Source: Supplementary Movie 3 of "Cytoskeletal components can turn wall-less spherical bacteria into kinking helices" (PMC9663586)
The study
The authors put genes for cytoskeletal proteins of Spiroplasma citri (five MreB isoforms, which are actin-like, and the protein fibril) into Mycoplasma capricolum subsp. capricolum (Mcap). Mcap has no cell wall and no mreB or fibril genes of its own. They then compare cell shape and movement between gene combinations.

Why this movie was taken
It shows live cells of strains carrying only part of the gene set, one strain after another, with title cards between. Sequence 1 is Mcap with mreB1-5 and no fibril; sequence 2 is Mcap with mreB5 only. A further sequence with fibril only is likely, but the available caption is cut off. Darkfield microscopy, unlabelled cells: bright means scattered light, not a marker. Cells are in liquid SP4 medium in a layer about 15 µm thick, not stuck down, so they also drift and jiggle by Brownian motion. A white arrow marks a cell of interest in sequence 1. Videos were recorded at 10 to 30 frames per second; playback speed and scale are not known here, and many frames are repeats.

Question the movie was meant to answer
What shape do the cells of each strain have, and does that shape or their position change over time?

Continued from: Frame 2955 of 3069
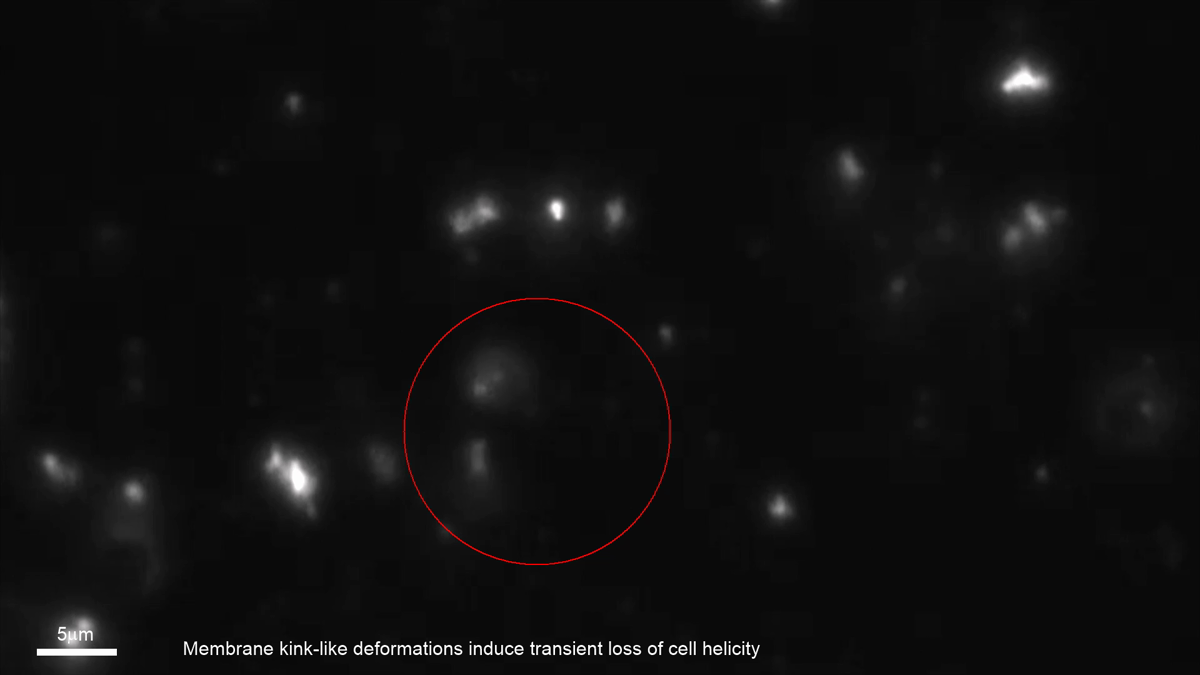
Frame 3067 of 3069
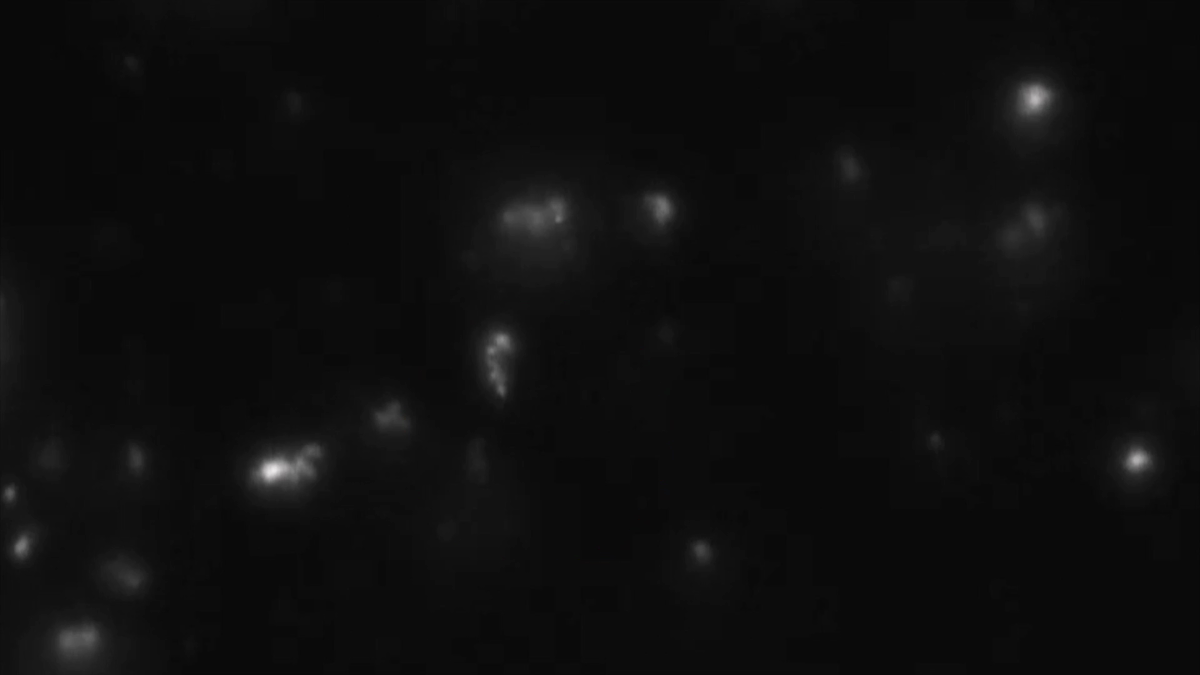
Fibril alone lets this helix fold nearly double and reopen with its turns intact, so the ribbon is flexible but keeps a preferred curvature. The circled cell comes back into focus as a curved filament nearly 4 µm long with about five beads, so the disc seen earlier was only defocus. It straightens into a smoother, slightly blurred rod, folds mid-body into a V about 2.5 µm across, reopens to about 4 µm, and ends upright with one tip hooked. The V's arms are beaded and their summed length is still about 4 µm, so this is bending rather than shortening or tilt, and it makes folding likelier for the earlier clump.

With no MreB to hydrolyse ATP, thermal bending is the likeliest drive, and no kink visibly travels. The cell rotates but stays within about 1 µm, so it shows no swimming. Similar folds here warn that kink-like bends in the MreB strains do not by themselves prove active kinking. A lobed neighbour shows a serrated arm, perhaps another flexible filament or an overlapping cell.

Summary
Mycoplasma capricolum has no wall, so a curved filament lying under its membrane can probably bend the whole cell into a helix while turgor and membrane mechanics resist. With MreB1-5 and no fibril (frames 141-960), the arrowed cell was a serrated filament about 9 µm long with turns about 1.35 µm apart. It repeatedly bent, stepped through paired, opposed kinks (277, 379, 955), folded to about 5 µm (638) and re-extended (694), keeping its turns. With MreB5 alone (1027-2137), a filament without steady turns swung between compact, folded or ring-like forms of about 2 µm and extended forms of 3-4 µm, and was extended when last seen. With fibril alone (2203-3067), a helix about 4 µm long with turns about 1 µm apart repeatedly lost its beading, regained it, folded into a V and reopened. Local rearrangement of MreB filaments could drive bending in the first two strains, whereas fibril probably acts as an elastic ribbon. Thermal flexing was never excluded, and no cell swam in a directed way.

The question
The movie answers this partly. MreB1-5 gives a long, flexible helix whose shape changes repeatedly and recovers (141-960). MreB5 gives a short, soft filament with uncertain helicity that folds and reopens (1065-2137). Fibril gives a short helix that is lost and restored (2203-3067). Only one cell per strain was followed closely, and many neighbours in the first and third strains were compact or lobed, so these shapes are not uniform. The free MreB5 and fibril cells wandered several micrometres as diffusion would predict. The MreB1-5 cell pivoted about a thick end that seemed tethered, so its swimming ability was not tested. Handedness was unreadable, so active kinking is not proven.

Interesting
The MreB1-5 and fibril-only helices had different pitches, about 1.35 and 1.0 µm, in the same host. Membrane and cell width alone therefore probably do not set pitch; each filament may bring its own curvature. Both are looser than the 0.7 µm reported for S. eriocheiris cells (PMC9582952) and for fibril alone in a synthetic minimal mycoplasma (PMC9710875). Confidence is moderate for the difference between these two cells and low for the strains. Cryo-electron tomography and pitch measurements in many cells, including osmotically swollen ones, would test this.

Bends in the MreB1-5 cell sometimes ran along it, toward the thick end (325-343, 607-619, 637-655) or away from it (553-571), but over the whole sequence neither direction clearly prevailed. In the paper's Supplementary Movie 2, a helix with MreB1-5 and fibril that is labelled non-kinking only curved gently, so Brownian motion does not always fold such a cell, although fibril may stiffen it. Yet the fibril-only cell folded and recovered without MreB (3013-3067), so kink-like shapes need no MreB ATPase. I am fairly sure of the folding, but not of its cause. ATP depletion, ATPase-dead MreBs and high-speed imaging that reads handedness would separate active from passive bending.

In the minimal mycoplasma, MreB5 alone left cell shape unchanged (PMC9710875), whereas this MreB5 cell was filamentous. The host, or the S. citri version of MreB5, may matter, but one cell cannot show it, and mycoplasmas without MreB can be elongated. Shape counts in cells with and without MreB5 would decide.

